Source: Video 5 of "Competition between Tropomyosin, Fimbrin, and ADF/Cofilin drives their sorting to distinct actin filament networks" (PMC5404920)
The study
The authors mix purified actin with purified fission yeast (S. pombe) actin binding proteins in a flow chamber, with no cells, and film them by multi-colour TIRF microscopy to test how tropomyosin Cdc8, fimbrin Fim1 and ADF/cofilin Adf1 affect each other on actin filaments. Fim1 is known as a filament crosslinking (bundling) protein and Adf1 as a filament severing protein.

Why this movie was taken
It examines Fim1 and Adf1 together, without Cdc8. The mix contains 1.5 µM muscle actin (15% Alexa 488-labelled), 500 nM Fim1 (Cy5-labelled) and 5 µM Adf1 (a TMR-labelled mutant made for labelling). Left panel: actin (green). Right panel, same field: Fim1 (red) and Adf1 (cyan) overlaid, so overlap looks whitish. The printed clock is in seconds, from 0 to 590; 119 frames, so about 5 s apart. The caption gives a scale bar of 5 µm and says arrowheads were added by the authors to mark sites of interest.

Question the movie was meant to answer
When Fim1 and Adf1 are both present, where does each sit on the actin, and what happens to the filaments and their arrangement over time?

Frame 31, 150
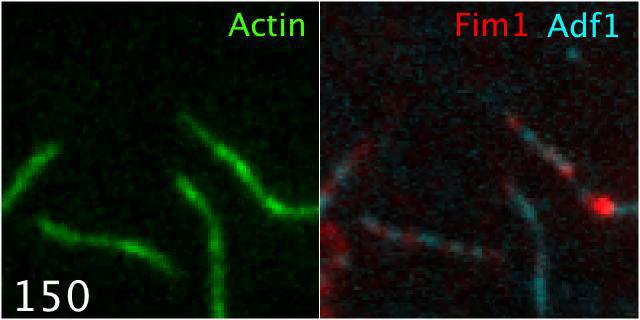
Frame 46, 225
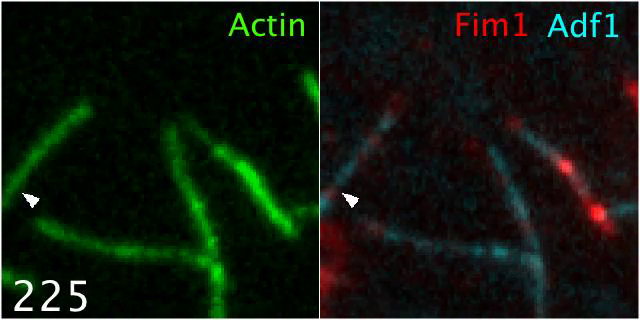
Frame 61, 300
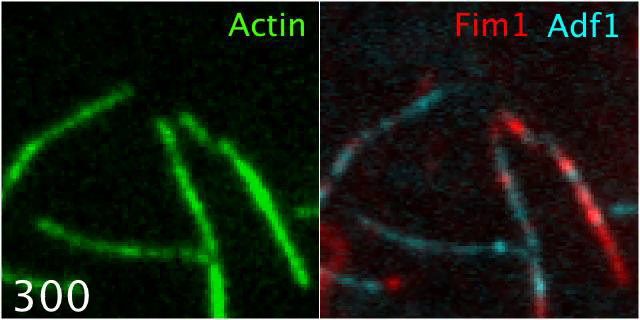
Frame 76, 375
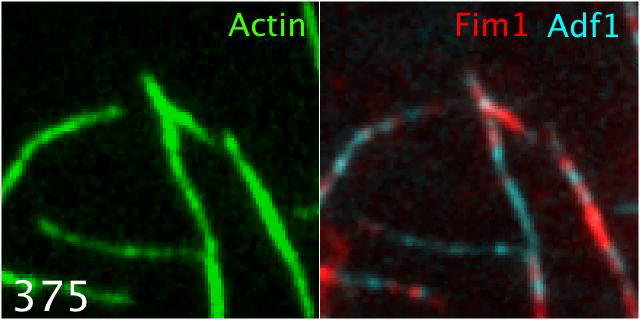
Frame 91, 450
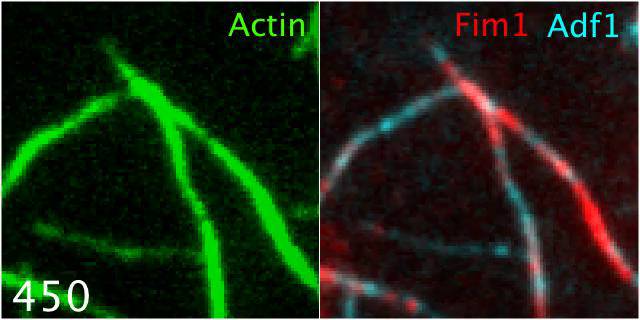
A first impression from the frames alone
Fim1 appears to keep pieces that Adf1 cuts off, moving actin between filaments. Seen: the central filament touches the bundle's thin end by 230 s, Fim1 concentrates there, and after separation at 250-255 s the central filament is shorter and the bundle end keeps extra actin. At about 340 s the arch breaks on the edge filament's side and the central filament keeps a segment. At about 360 s a Fim1-rich piece of the main bundle stays on the central filament. Inference: a crosslink followed by a nearby cut works as cut-and-paste, so severing can build a bundle without waiting for new polymerisation. Fim1 and Adf1 acting together is the study's theme, but this sequential handover is a specific mechanism.

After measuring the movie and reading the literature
Cut actin filament ends stay on neighbouring bundles
In this test-tube mix, one actin filament tip gathered the crosslinker Fim1 where it touched a neighbouring bundle, then broke off and stayed with that bundle, a kind of event that the paper already describes and shows.

Fim1 ties actin filaments together and Adf1 cuts them. The first reader proposed that when a tie comes before a nearby cut, the cut piece moves to the other filament. The decisive tests, two actin colours and matched single-protein movies, could not be run. Of the three events listed, one is clear, one is mixed and one undoes itself. Of the eight breaks the authors mark, only two leave actin on a different filament for good, by eye.

The clear event is real. From 230 to 250 s the central filament's tip sits against the thin end of the main bundle. At 255 s it is 1.67 µm shorter by hand tracing, and an automatic tracing gives a loss of 1.3-1.5 µm since before contact. Growth is only 0.2-0.25 µm per frame. The bundle's end holds about twice its earlier actin and keeps it. Fim1 there rises from 14-21k to 52k before the break, with no such rise on two other stretches, though it also goes on rising afterwards. The balance is loose: the bundle gained about 40% more than the piece should carry, perhaps from a change in height above the glass.

The second event is a mixture. The edge filament lost 2.28 µm and the central one gained 2.78 µm with little change in their sum, and an Adf1 patch changed sides. But growth along the arch could supply half or more of that gain.

The third event does not hold. The Fim1-rich piece stays on the central filament, but the bundle rejoins it by 380 s.

None of three other movies shows a lasting handover. Video 6 has one break that rejoins; I noticed none in Videos 3 and 4, by eye only. That Adf1 made these cuts and Fim1 held the pieces is inferred. Mechanical breakage and sticking to the glass are not excluded; one early piece stayed put with no neighbour.

The paper already makes the main point. It says severed filaments were quickly incorporated into nearby bundles, citing this video, and Fig 7C shows the same order of contact, Fim1 gathering, break and retention. I did not find a donor-to-recipient balance there. The further idea, that bundles are built this way without new polymerisation, is not supported: donors regrow at once and the authors credit new growing ends. The finding is partly right, rare in this field of view, and mostly already in print.

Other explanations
1. Donor retracts whole and the bundle gains by growth. Against in event 1: loss is 5-9 frames' worth of growth and the bundle's gain is present at once. Probability 0.05 for event 1; about 0.35 for event 2, where growth may supply half or more.
2. TIRF depth: the thin bundle end lay off the surface and brightened when pulled down (about 500 per px before contact, against 850-950 in the donor). Could explain the 40% excess, not the donor's loss. Probability 0.3 as a contributor, 0.05 as the whole.
3. Mechanical breakage of a tethered, fluctuating filament rather than an Adf1 cut. Not excluded. Probability 0.25.
4. Surface sticking holds the piece. The first break (60 s) left a piece in place with no neighbour before it rejoined its parent, so this happens here. Event 1's extra actin lies along the bundle, which favours crosslinking. Probability 0.15 as a contributor.
5. Display or saturation artefact. Thick bundles saturate; the thin segments used stay lower. Probability 0.03.

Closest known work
PMC5404920 (source; opened, passages and Figs 5-8): nearest. Same proteins, same movie, same event class; Fig 7C has the same order. Left as new: only the length and intensity bookkeeping for one clear event, plus a possible exchange between two single filaments.
PMC6557641 (opened, passages): cites the source for Fim1 boundaries enhancing Adf1 severing; nothing on pieces changing filaments in those passages.
PMC10949937 (opened, passages): cofilin on fascin bundles; bundling slows disassembly. No piece changes filaments in those passages.
PMC9068697 (abstract opening only): fascin-linked and cofilin-decorated states in filopodia.

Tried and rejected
Fixed-box conservation for event 1: contaminated by the crossing tip and by growth; replaced by profiles.
First threshold test of the donor's length: showed no shortening (8.35-8.74 µm in frames 52-53). It is invalid because its traced path is longer than the straight distance to its target (about 7.4 µm) and appears to detour through the bundle end. Redone excluding that strip, which does show the loss. In that rerun frame 53 reads low (4.8-5.1 µm) because the tip is dim.
Event 3 gap trace: frame 74 followed a wrong path and is ignored.
Fim1 control: the horizontal filament's values go negative after background subtraction, so it shows only the absence of a comparable rise.
End-to-end joining as the cause of the arch: left open, polarity cannot be read.

